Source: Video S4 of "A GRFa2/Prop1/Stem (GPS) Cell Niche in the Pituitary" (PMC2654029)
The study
The authors examine non-hormonal pituitary cells that carry GFRa2, a co-receptor for the ligand Neurturin, in rodents and humans. They isolate these cells with an anti-GFRa2 antibody and test how they behave in culture.

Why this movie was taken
It is one of several films of live cultures of purified GFRa2+ cells. Anterior pituitaries were dispersed with collagenase, and the GFRa2+ cells were kept in suspension in uncoated wells in serum-free conditioned medium (SpherM), typically for 5-7 days before filming. The cells are most likely from normal male rats; the caption does not give the species. The authors call the multicellular clusters spheroids, and describe them as either compact or hollow. Single panel, transmitted light; no fluorescent marker or added treatment is mentioned. Frame interval, duration and scale are not given, and many frames are repeats. Magnification and field appear to differ between the first and last frames.

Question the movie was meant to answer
What do live spheroids look like in suspension culture, and how do they behave over time?

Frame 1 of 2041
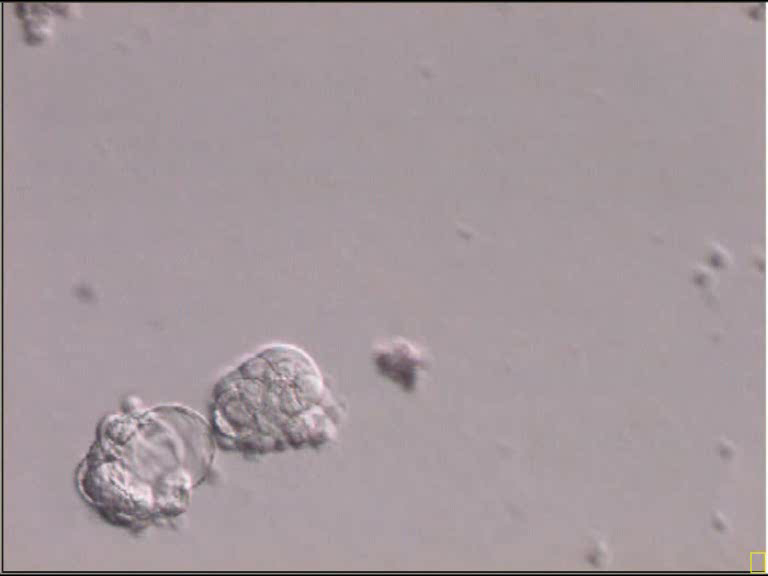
These are GFRa2+ cells from the adult anterior pituitary, non-hormonal cells that carry a GPI-anchored co-receptor. In other systems GFRa2 binds Neurturin and signals with the RET kinase. Pituitary cells of this kind are epithelial-like and line the remnant cleft, where they are proposed to act as progenitors. In uncoated wells they have little to attach to, so adhesion between cells, probably cadherin-based, should dominate and hold them in clusters. The film asks what those spheroids do while alive: whether they stay compact, hollow out, move or change shape.

At the start, two neighbouring spheroids already show different architectures. One is compact, its rounded cells packed against each other with their borders still traceable and a smooth outer margin along one side. The other has its cells massed to one side of a clear, thin-walled dome, which suggests a fluid-filled cavity bounded by a stretched cell layer. An epithelium could inflate such a cavity by pumping ions inward, with water following, but a large bleb or swollen vacuole from a damaged cell could look similar in one image. Small bodies scattered nearby are probably single cells or remnants. Fusion, growth and motion cannot be judged yet.

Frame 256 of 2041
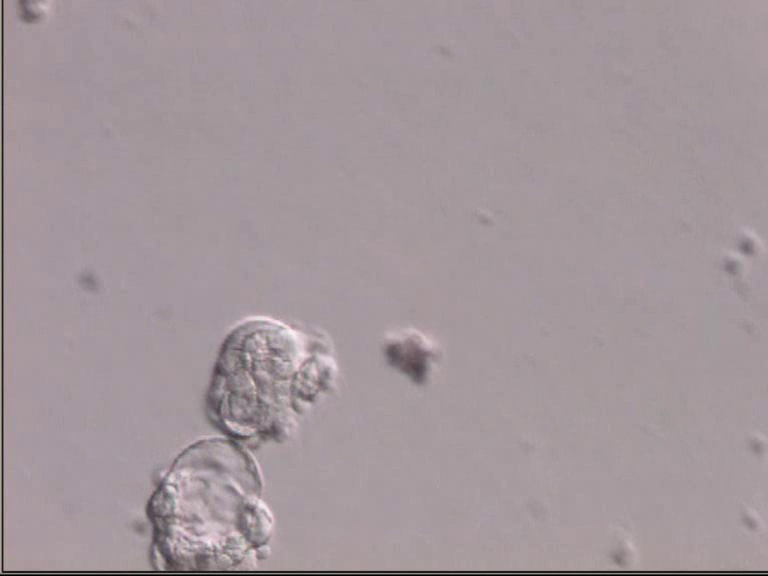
The two spheroids turn together as a linked pair, by roughly 40 degrees, swinging the hollow one around its compact neighbour while the dome keeps touching it. Their surface landmarks rotate in the same sense and by the same amount: the compact spheroid's rough side swings outward and the hollow one's small attached cell is carried around with it. This suggests that adhesion, or at least sticky contact, couples them, but there is no sign of fusion. Turning is quicker at first and then slows.

The pair pivots about a point inside the compact spheroid, which hardly travels, while the hollow one sweeps a wide arc. Either torque acts on the compact spheroid, or the hollow one is driven around a partner held by drag on the dish. Single cells and debris stay fixed once a slow enlargement of the image is allowed for; they probably rest on the dish, so they report little about flow. A loose clump creeps slightly toward the pair. A uniform current alone is unlikely to explain the turn. Local flow or beating cilia could supply the torque; cells lining the pituitary cleft can be ciliated, but no cilia are resolved here.

The dome stays taut and about the same size, which favours a stable, sealed cavity over a short-lived bleb. The deeper groove beside the compact spheroid's side lobe may simply reflect a new viewing angle.

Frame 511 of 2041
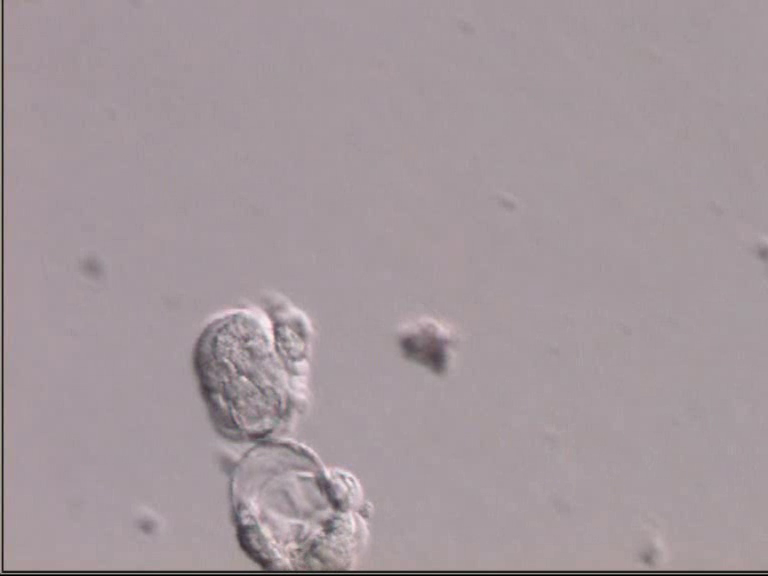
The two spheroids keep turning together, through roughly another 35 degrees in the same direction, so the hollow one swings farther around its compact partner, which again hardly travels. The turn is now fairly steady, so the earlier slowing was not a stop; whatever supplies the torque is still acting. The dome stays against the compact spheroid's end, and the hollow one's attached cell travels with it, which fits a persistent adhesive contact without fusion.

The compact spheroid probably also rolls out of the focal plane, because different cell borders come into view and the groove beside its side lobe opens. That lobe may be a less integrated group of cells, though viewing angle could exaggerate the separation.

The nearby clump stays almost where it was and does not turn. This favours torque from the spheroids, perhaps ciliary beating, but local shear acting on an elongated pair remains possible. The dome remains taut, with no clear swelling or collapse, consistent with a sealed cavity.

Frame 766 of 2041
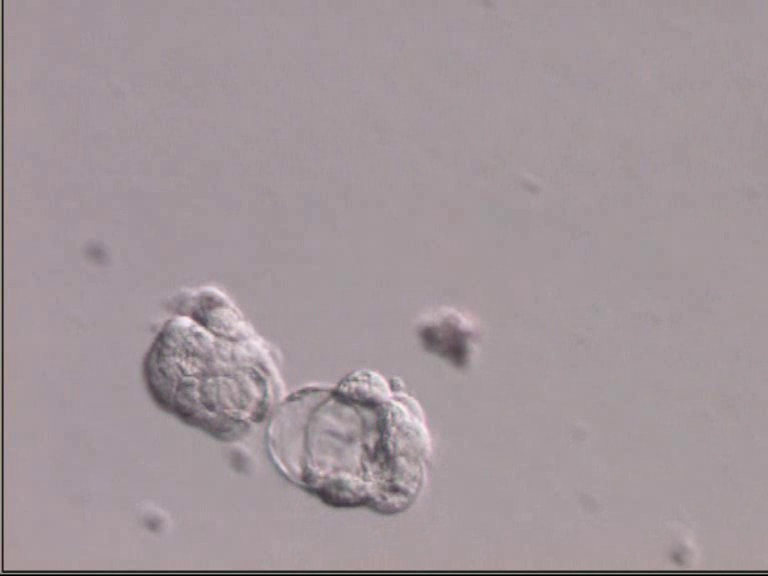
The linked spheroids keep rotating in the same direction, through roughly another 40 degrees, bringing the hollow one up beside its compact partner. Their landmarks turn by similar amounts and the same part of the dome faces the contact, so the pair behaves almost like one rigid body, as expected from a firm adhesive junction without fusion. The compact spheroid, nearly stationary before, now also travels across the dish, by about a third of its width.

At this scale motion stops almost as soon as the force does, so the steady turn, now about 120 degrees in total, needs continuing torque and makes settling unlikely. Nearby debris stays fixed. Ciliary beating is a plausible motor, but the blurred fringe on the compact spheroid's lobe cannot be identified as cilia, and local shear is not excluded.

The hollow spheroid is now fully visible: its cells form a cup along the far rim and both flanks, capped by the taut dome. The curved line inside is probably the cup's lip, which favours a multicellular cyst over a single-cell bleb. The compact spheroid exposes new cell borders, suggesting a slight roll.

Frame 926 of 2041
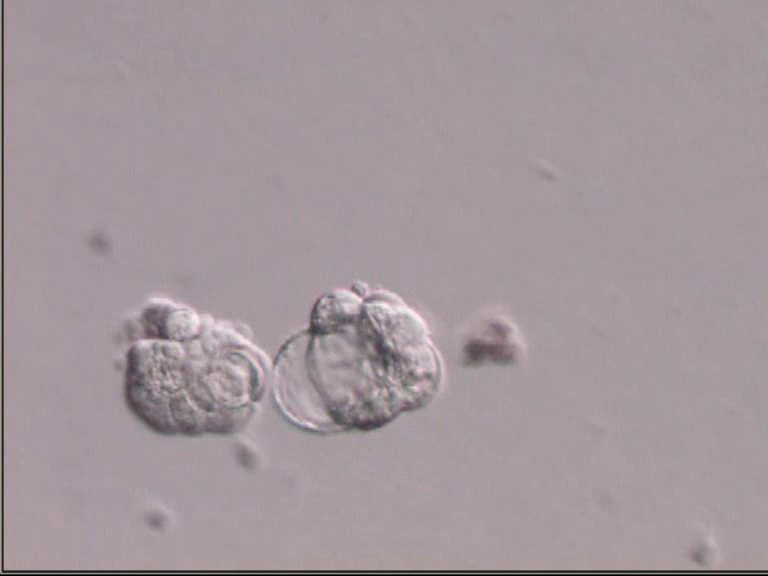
The linked spheroids keep turning the same way, by about another 30 degrees, and speed up through the interval until the hollow one lies level with its compact partner. The side lobe of one and the small attached cell of the other turn by similar amounts, so they still behave as a coupled pair, touching only at the dome with no sign of fusion.

The loose clump stays almost still until the hollow spheroid's cell-rich side swings up against it, then it tumbles and is pushed outward as a gap opens. Debris on the dish does not move. The clump moves away from the spheroid rather than along with its turning surface, and keeps going after the gap appears. Contact may have freed it, but fluid driven outward from the surface, as beating cilia could do, explains the continued motion better than drag by a passively turning body. No cilia are resolved.

Near the contact, the compact spheroid shows a rounded body edged by a clear crescent that travels with its surface. This could be a small early cavity or a cell partly wrapped by a neighbour. The dome stays taut without clear growth, so its cavity still seems sealed.

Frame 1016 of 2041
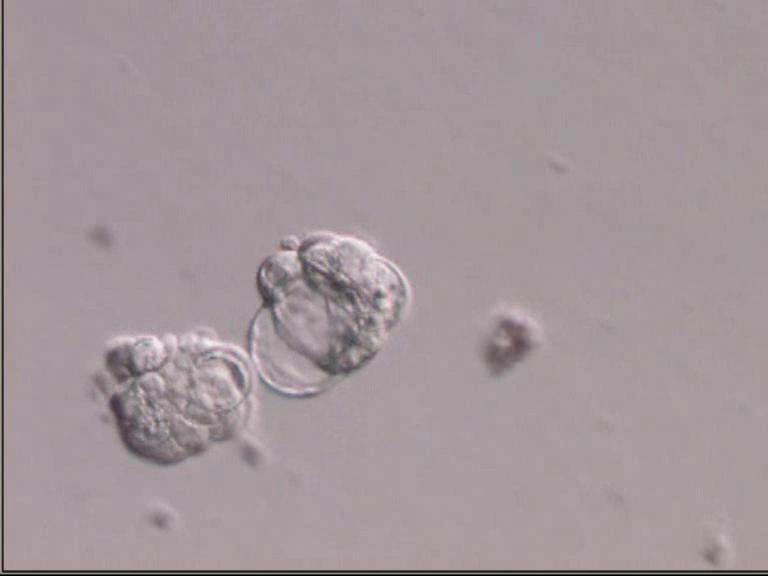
The pair keeps turning in the same direction, by about another 25 degrees, and quickens toward the end, carrying the hollow spheroid past its compact partner. The side lobe, the clear crescent and the hollow one's attached cell turn broadly together, so the narrow dome contact still transmits motion without fusion. The torque therefore persists, though repeated frames make its speed uncertain.

The pair also travels sideways. The tumbling clump at first continues outward although clear fluid now separates it from the hollow spheroid, then stops and starts to creep back. Since motion at this scale ends with the force, contact cannot be pushing it across that gap; fluid moved by the hollow spheroid probably is, which strengthens the case for surface cilia, still unresolved. The blurred bodies stay fixed, even one beside the compact spheroid; they are probably stuck to the dish or lie at another depth.

The hollow spheroid now shows more clearly a second thin, clear rim on the side opposite its dome, perhaps a stretched cell or a smaller blister. The compact one's crescent looks broader, which could mean a widening cleft, but a slight roll would explain it too. The main dome stays taut and unchanged in size.

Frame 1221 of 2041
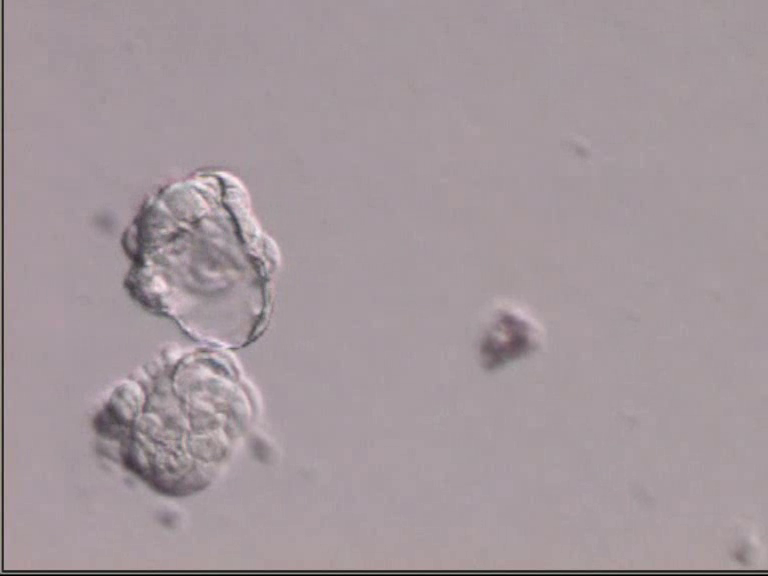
The spheroids stay in contact but no longer turn as one rigid body. The hollow one swings about 55 degrees around its compact partner, while the compact one's side lobe and crescent turn only a little over half as far. Contact remains beside the crescent but shifts from the dome's flank to its tip, so the dome has rolled over its neighbour. This weakens my earlier reading of a firm junction; a small, sticky or yielding contact fits better. The loose clump creeps back toward its old place, by about a third of its width, as the hollow spheroid moves away, perhaps drawn by fluid or by an unseen strand. Debris on the dish stays fixed, so the torque still seems local, though its source is unseen.

Turning nearly pauses midway, then resumes. Late on, the hollow spheroid also rolls out of plane: its small attached cell disappears from view, and the cavity is seen from a new side. Beaded thickenings now appear along the dome wall, probably the bodies of stretched cells, which supports a cell-lined cyst. The dome looks more tapered, but the roll could explain that without fluid loss.

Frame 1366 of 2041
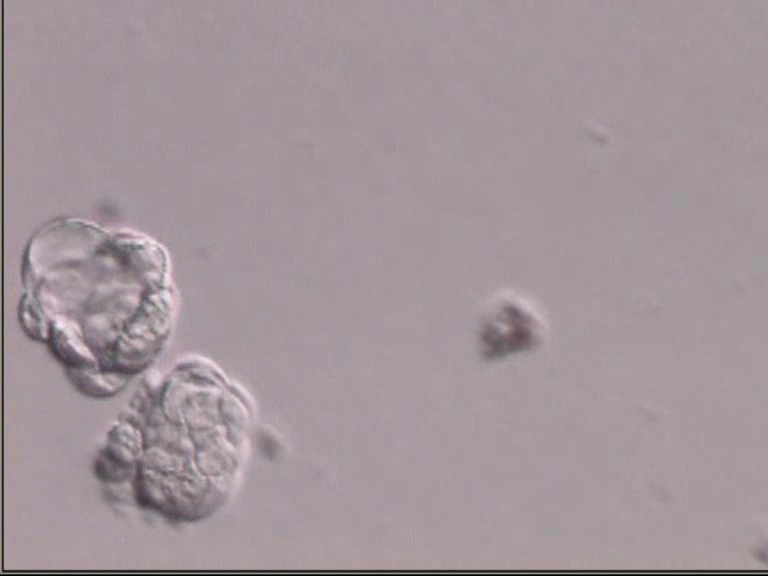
The hollow spheroid now spins largely on its own. Its dome leaves the contact and swings through roughly half a turn, in the same sense as before, to point away from the compact spheroid, whose lobe and crescent hardly move until a late turn of 15-20 degrees. The hollow one's centre meanwhile travels only about 40 degrees around its partner, too little for simple rolling to explain the spin, so the surfaces probably slip or separate; a narrow gap seems to open. This corrects my view of a strongly coupled pair: adhesion is weak, and much of the torque probably acts on the hollow spheroid itself.

Late on, both spheroids also lurch the same way, the compact one by about a quarter of its diameter, while the debris stays fixed. The clump finishes creeping back and comes almost to rest. Such local motion makes beating cilia on the hollow spheroid's outer surface more plausible, though none are resolved and local flow remains possible.

As it tumbles, cells ring a clear interior from several angles, strengthening the case for a multicellular cyst. The dome looks round again, so its earlier taper was probably viewpoint, not fluid loss, and a smaller blister shows opposite it.

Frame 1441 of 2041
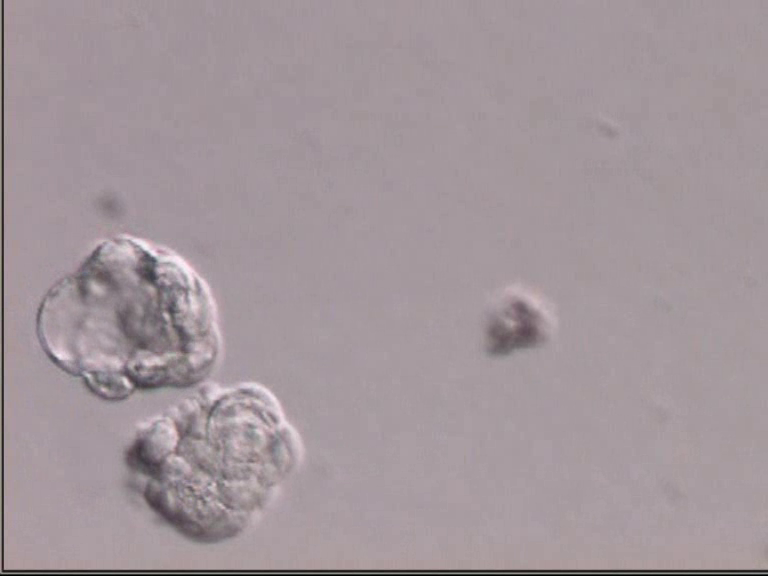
The hollow spheroid keeps spinning in its earlier sense, its dome and small attached cell turning about 60 degrees, while its orbit around the compact one has nearly stopped. The compact spheroid now turns the other way, more slowly: its side lobe and clear crescent shift by roughly 20-30 degrees, with some roll out of plane. The facing surfaces therefore move in the same direction, like unequally turning gears, so the hollow spheroid may be dragging its neighbour by light contact or through the thin fluid layer between them.

This opposite turning argues against one uniform shear flow, which should rotate both alike, and favours torque generated at the hollow spheroid, perhaps by outward-facing cilia, though none are resolved. The pair also shifts together while the clump moves little. The compact spheroid crosses a blurred body that stays put, confirming that this body lies at another depth and says little about nearby flow. The dome stays rounded and taut, so vigorous tumbling has not breached the cavity.

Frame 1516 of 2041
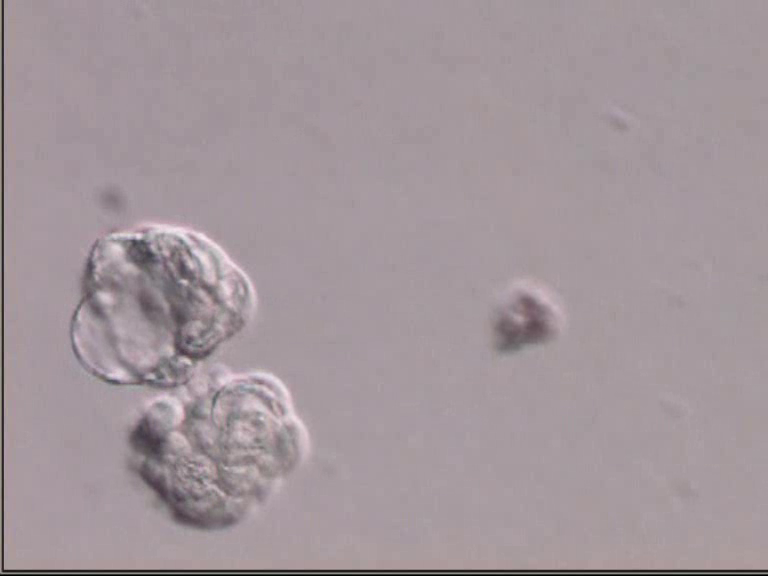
The hollow spheroid keeps spinning in its earlier sense, but only about 30 degrees this time, roughly half the previous turn, as its dome and small attached cell swing around together. The compact spheroid nearly stops turning, its lobe and crescent holding almost the same orientation. Its opposite turning was therefore not sustained, so the gear-like drag I proposed is at best weak or intermittent.

The hollow spheroid's centre also moves back over its partner by about 10 degrees, reversing its earlier orbit. That is opposite to the way this spin would roll it across the neighbour, so the surfaces must slip or be separated by fluid. A patchy ciliary drive could spin and push it differently as it tumbles, but cilia remain unresolved. The clump and the debris on the dish stay in place, so there is no sign of a general current or of stage movement.

The attached cell now reaches the small knobs on the compact spheroid, possibly making a new contact. The dome stays taut, and curved lines across it could be cell borders or folds in the cyst wall.

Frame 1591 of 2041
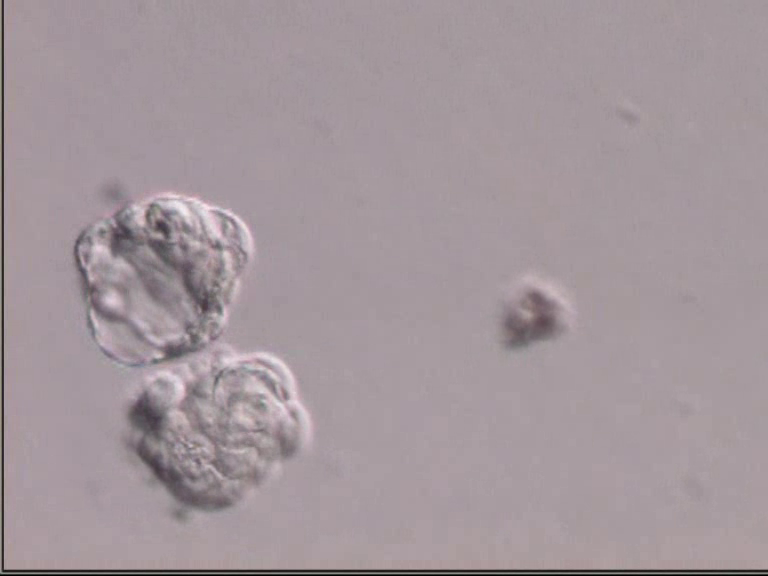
The hollow spheroid is still turning in its earlier sense, but slowly for most of this interval before it tumbles more quickly at the end. Its attached cell moves about 20-30 degrees around the rim and away from the compact spheroid's knobs, so the contact I suggested last time did not hold; any adhesion there is weak or brief. The compact spheroid's lobe and crescent keep nearly the same orientation, so little torque passes between them. This uneven motion would fit a patchy drive from surface cilia, but none are resolved and local flow remains possible. Both spheroids shift the same way while the clump and dish debris stay put, so they are truly travelling and not being carried by the stage.

The late tumble includes an out-of-plane roll, which brings the smaller blister into clearer profile and makes the dome look flatter and more angular. Because the clear interior stays broad and the wall unbroken, a new view of the cyst is likelier than fluid loss.

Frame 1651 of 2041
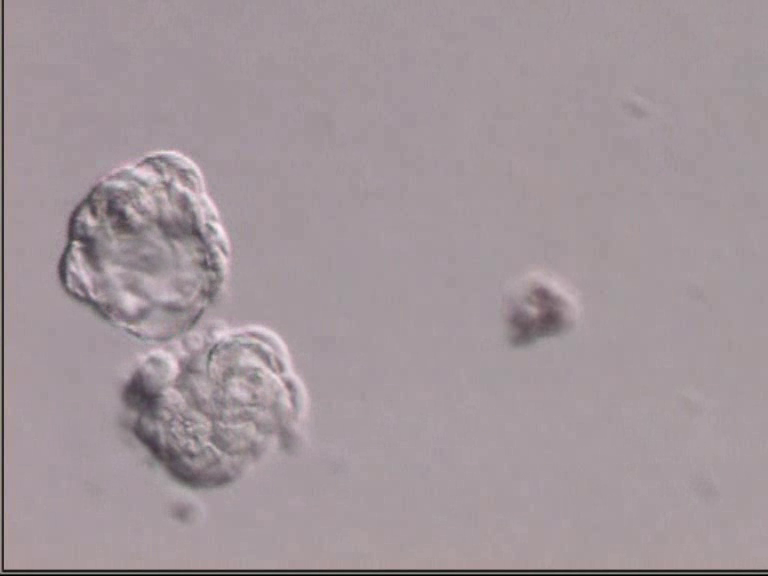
The hollow spheroid goes on spinning in its earlier sense, with its blister and the corner opposite turning about 40-45 degrees around the rim, mostly later in the interval. Its compact neighbour keeps almost the same orientation, and the hollow one barely orbits it, so the two turn independently. The facing surfaces lie slightly farther apart, touching at most near the small knobs, which fits weak adhesion or only a fluid film between them.

Both spheroids also travel together in the same direction, by roughly a sixth of their diameter, while the clump and dish debris stay in place. Surface cilia could propel as well as spin them, but none are resolved and local flow could carry both.

The cyst also rolls out of plane: cells now border the clear interior on most sides, and the dome shows as a narrower, rounded cap with a scalloped line inside it, probably the cell layer's edge. The outline is convex and unbroken again, supporting viewpoint rather than fluid loss for its earlier angular look.

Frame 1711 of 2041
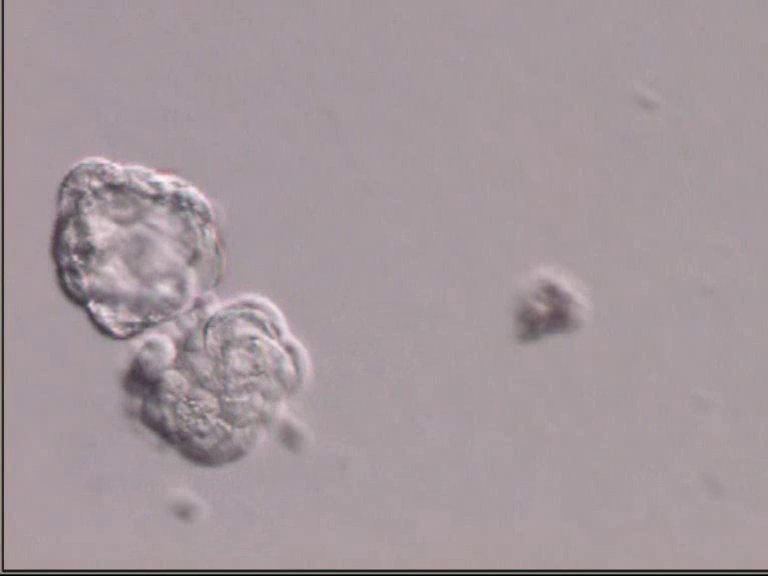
The hollow spheroid spins another 50-60 degrees in its earlier sense, with its blister, sharp corner and thin-walled dome moving around together before the turn slows late on. Cells still ring a broad clear interior, and a faint oval patch stays near its centre. This patch is perhaps a wall cell seen face-on near the rotation axis, so most of the turn is in-plane. The dome now forms a thin, unbroken crescent outside the cell layer, consistent with a sealed cyst.

The compact spheroid moves toward its hollow neighbour and closes the earlier gap, so its small knobs now lie against the dome's flank. It turns by at most about 10 degrees, in the same sense, rather than counter-rotating like a gear, so the contact still transmits little torque. The blurred bodies and clump stay in place during this approach. Cilia on the cyst could be drawing fluid and its neighbour inward, but none are resolved, and sticky contact could also close the gap.

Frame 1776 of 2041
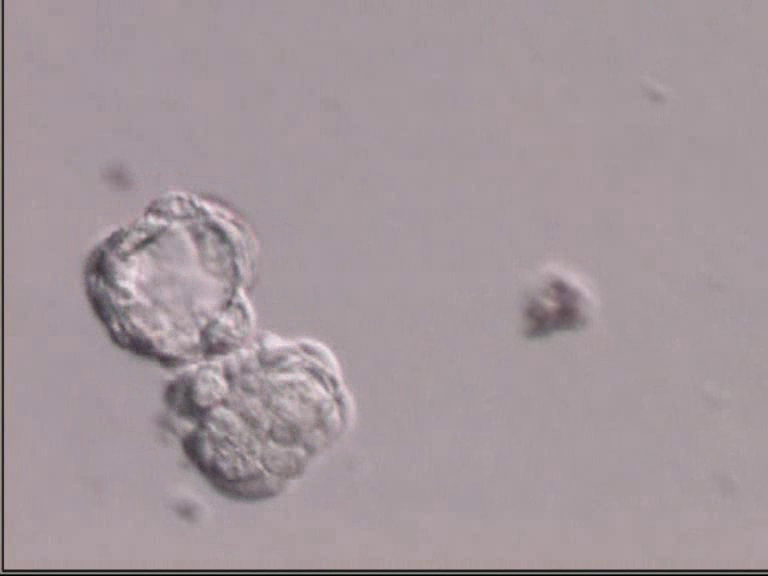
The pair barely moves for most of this interval, then both spheroids travel and tumble within a short burst. Its last step is an abrupt jump in position and view, so recording time may be missing there and the speed cannot be trusted. The hollow spheroid spins roughly 25-30 degrees in its earlier sense as its corner swings toward the compact neighbour. It also rolls out of plane, so a rounded cell in its wall now lies beside the neighbour's small knobs. The cells again form a ring around a broad clear interior, and the thin outer dome persists, so the cyst still seems sealed.

The compact spheroid turns about 10 degrees the other way and rolls, exposing new rounded cells while its inner crescent fades. That crescent was therefore probably a cell border or cleft seen from one angle, not an expanding cavity.

Both travel together by about a third of their diameter without orbiting, covering one blurred body and uncovering another, while those bodies and the clump stay fixed. Stage movement cannot explain that. Their shared travel fits weak adhesion or fluid coupling, with unseen cilia or local flow as the drive.

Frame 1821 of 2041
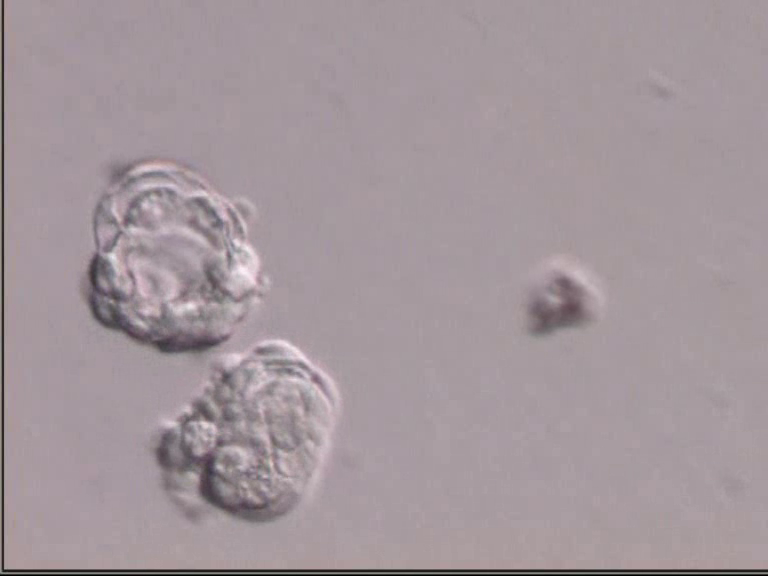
The spheroids come apart, which shows that whatever joined them was weak: a clear gap opens during a quick tumble midway and then widens slowly, with no visible strand between them. Both margins stay intact, so cohesion within each spheroid clearly outlasts adhesion between them, probably because cell junctions form within clusters but never matured across the contact.

The hollow spheroid turns in its earlier sense and rolls out of plane, carrying its thin dome to the side away from its neighbour. The compact spheroid turns the same way by roughly 30 degrees, its rounded lobe cells and layered rim moving together, before both nearly stop turning. Their facing surfaces would therefore move oppositely, unlike gears, so each may have its own ciliary drive or share a local shear flow; no cilia are resolved.

The cyst's dome now shows two contours, with rounded cells bulging beneath a clear outer wall. This may be overlapping cell layers or a partly divided cavity, but there is no sign of collapse.

